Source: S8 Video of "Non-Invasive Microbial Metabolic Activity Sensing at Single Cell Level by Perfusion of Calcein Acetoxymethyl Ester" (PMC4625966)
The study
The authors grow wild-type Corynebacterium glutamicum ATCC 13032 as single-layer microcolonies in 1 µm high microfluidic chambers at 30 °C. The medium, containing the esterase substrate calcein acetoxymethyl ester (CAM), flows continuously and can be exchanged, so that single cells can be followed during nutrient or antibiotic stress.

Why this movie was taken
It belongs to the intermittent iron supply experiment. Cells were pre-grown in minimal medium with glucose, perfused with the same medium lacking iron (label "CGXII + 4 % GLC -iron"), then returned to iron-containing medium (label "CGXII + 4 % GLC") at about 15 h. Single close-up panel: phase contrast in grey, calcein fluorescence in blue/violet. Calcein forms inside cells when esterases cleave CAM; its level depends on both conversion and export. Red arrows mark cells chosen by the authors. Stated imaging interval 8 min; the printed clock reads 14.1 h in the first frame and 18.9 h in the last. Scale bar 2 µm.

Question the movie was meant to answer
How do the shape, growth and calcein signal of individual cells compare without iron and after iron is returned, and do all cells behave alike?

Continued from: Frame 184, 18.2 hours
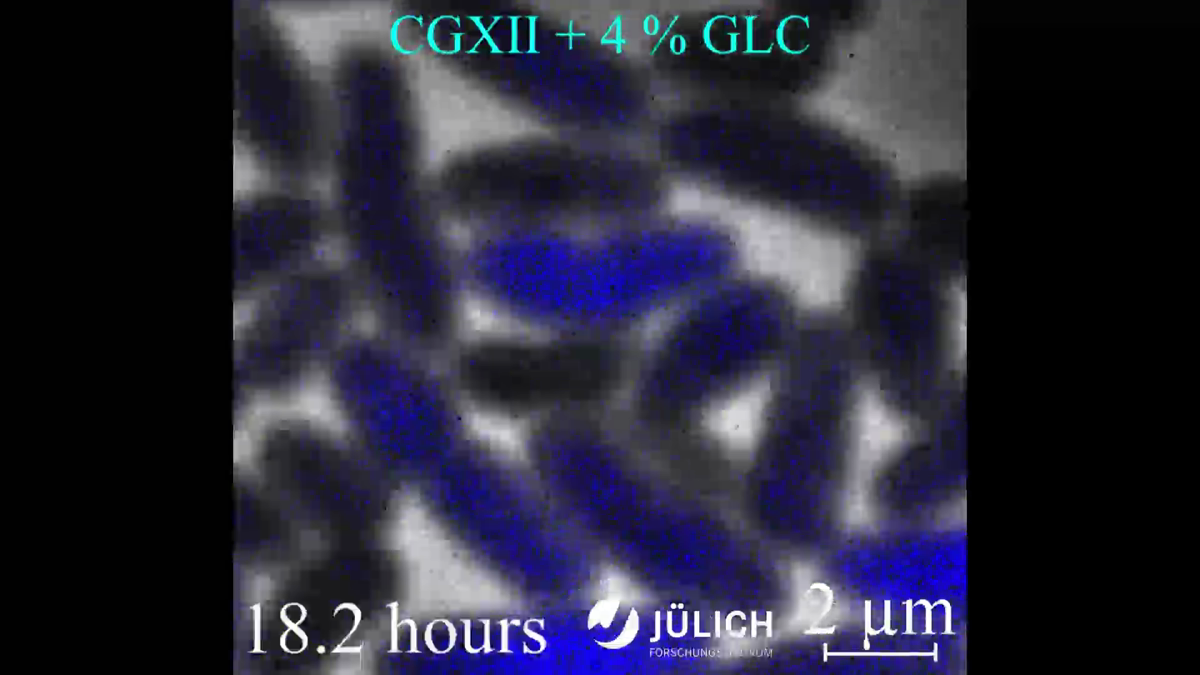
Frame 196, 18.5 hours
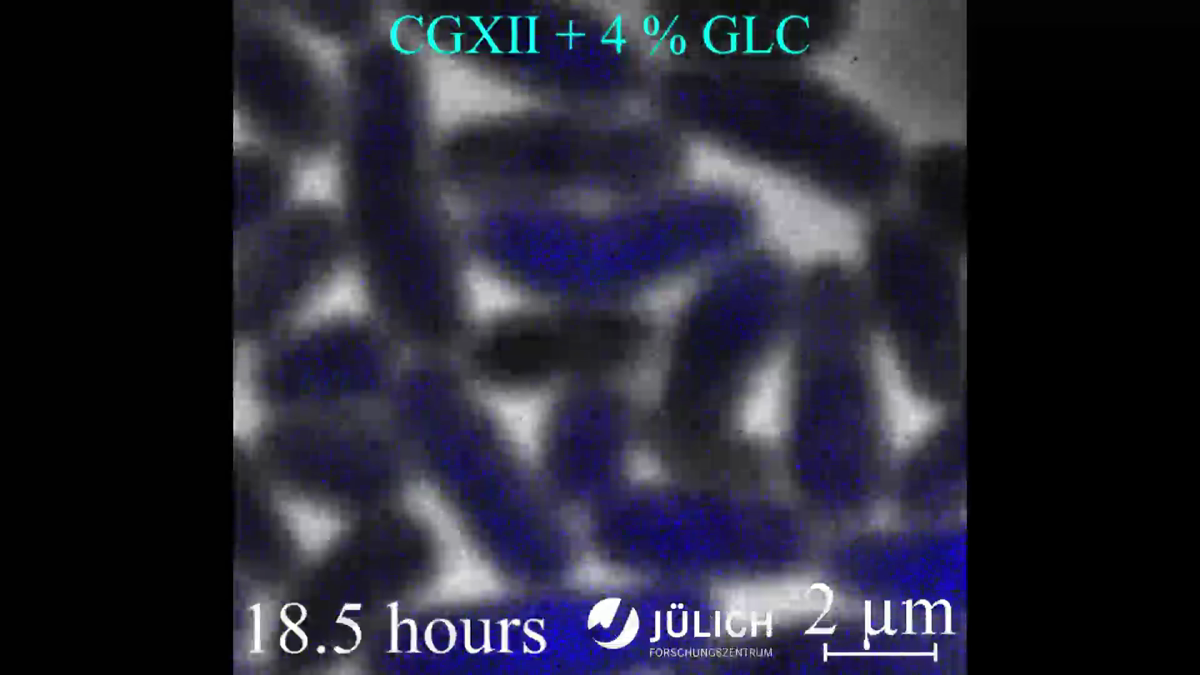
Iron-resupplied survivors now both divide and grow. Between 18.2 and 18.4 h, the narrowed cell below the left collapsed one and its labelled neighbour beneath the right collapsed one each fold abruptly into two tilted daughters, as expected for snapping. This confirms the suspected septum in the first cell, but the break lies off-centre rather than at mid-length: both divisions give a daughter of about 2 µm and a longer sister. *C. glutamicum* lacks the Min system that centres septa in many rods, so uneven placement is plausible.

The nearly calcein-free cell above the notched one gains about 0.3 µm more, while the left collapsed cell keeps its length, so growth is real and selective. The new daughters crowd their neighbours outward.

Calcein falls again in many survivors, most strongly in the notched cell, which stays intact and undivided. Dilution is too slow to explain this; restored export is plausible, though lower CAM supply or exposure remains possible. The dead cells stay dye-free.

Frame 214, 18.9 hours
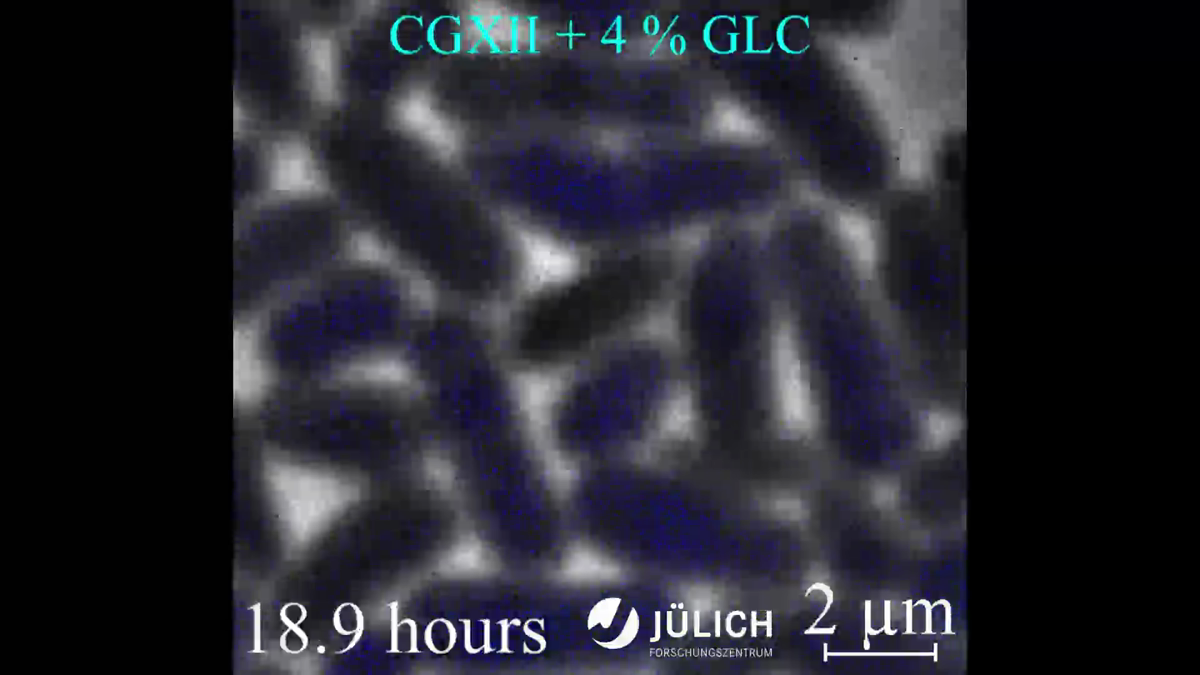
Survivors keep growing and dividing more than three hours after iron returned, so regained iron-dependent metabolism probably now supports wall synthesis. Between 18.6 and 18.8 h the upright cell folds abruptly into two tilted segments, most likely by snapping. The notched cell gains roughly 0.7 µm without dividing, and the labelled member of the right-hand pair gains about 0.4 µm as it tilts. The left collapsed cell turns by about 30° yet keeps its length: neighbours move it, but it does not grow. The right one remains a pale remnant.

Calcein fades in nearly all survivors, including the brightest ones at the lower edge, by more than growth could dilute it. Fluorescence outside the colony does not fall over these hours in the colony-wide movie, so weaker exposure is an unlikely cause. Restored export fits best with the link to growth; iron quenching or a declining supply of intact CAM could contribute. The notched cell resumed elongation only as it dimmed, so its earlier brightening was probably a temporary imbalance in a viable cell rather than lasting failure.

Overall, the cells did not behave alike: two similarly intact, labelled cells collapsed, while survivors regrew after a lag, including some nearly free of calcein.

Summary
*C. glutamicum* cells take up CAM, esterases release calcein, and export or leakage removes it, so calcein brightness reports a balance. Without iron (14.1–15.3 h), most cells stayed intact, weakly and unequally labelled, with little or no elongation (about 5% in an hour in one clear case, none in another). One completed division by 14.8 h, probably using an existing septum. The left arrowed cell lost its dye, bent and shrank by 14.4 h; the right one did so between 15.3 and 15.6 h, around the medium switch. Membrane failure is the likely cause, and neither regained dye.

After the switch, intact cells brightened together at 15.7 h without elongating. The colony-wide movies show the same jump when iron is withdrawn, so it follows the medium exchange rather than iron. Two more divisions followed by 16.2 h. Elongation rose from about 16.9 h and was clear in several cells by 17.8–18.2 h, which fits a lag while iron-dependent respiration and metabolism are rebuilt. Several cells snapped into daughters between 18.1 and 18.8 h. Calcein first diverged between cells, then faded in nearly all survivors by 18.9 h, while growing neighbours pushed the dead cells about.

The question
The movie answers this partly. Cells clearly did not behave alike: both arrowed cells collapsed (14.3 against 14.4 h; 15.3 against 15.6 h), while intact neighbours later grew and divided (17.4 against 18.9 h). Without iron, survivors were plump, grew very slowly and had weak, uneven calcein. After iron returned they lengthened after a lag; calcein jumped with the exchange, diverged, and then fell as growth sped up. The wider colony grew about 3% per hour before the switch and more than 20% per hour after 18.4 h.

The movie cannot show that iron caused each change. No parallel control kept without iron is shown, and the right cell's collapse cannot be ordered relative to the switch. Weaker exposure is unlikely to explain the late fade, because background fluorescence did not drop, but CAM supply, export and quenching remain confounded. Few cells are visible, and two were preselected.

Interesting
First, intact, labelled cells collapsed within one or two imaging steps, and the right remnant became paler than the left. Starvation may weaken membrane or wall, with different degrees of content loss. Collapse is fairly certain; the mechanism is not. Propidium iodide, a cytoplasmic fluorescent protein and an iron-free control could test it.

Second, calcein ran against growth within labelled cells but did not predict fate between cells. The upright cell and the one below the left remnant dimmed as they lengthened. The notched cell brightened about threefold by 17.8 h with little growth, then dimmed and elongated. Another colony cell, in the companion movie, stayed bright and did not grow for some three hours. Yet a nearly calcein-free cell regrew. Energy-dependent export is a good guess, not shown. Exporter mutants, membrane-potential dyes and an esterase-independent fluorophore would help.

Third, septa may persist through starvation. The long edge cell's halves differed threefold in calcein from 14.1 h, two hours before they snapped apart. The early closed septum is likely but inferred from dye alone. Membrane dye, fluorescent D-amino acids and tagged DivIVA or FtsZ could date septum closure and wall synthesis.

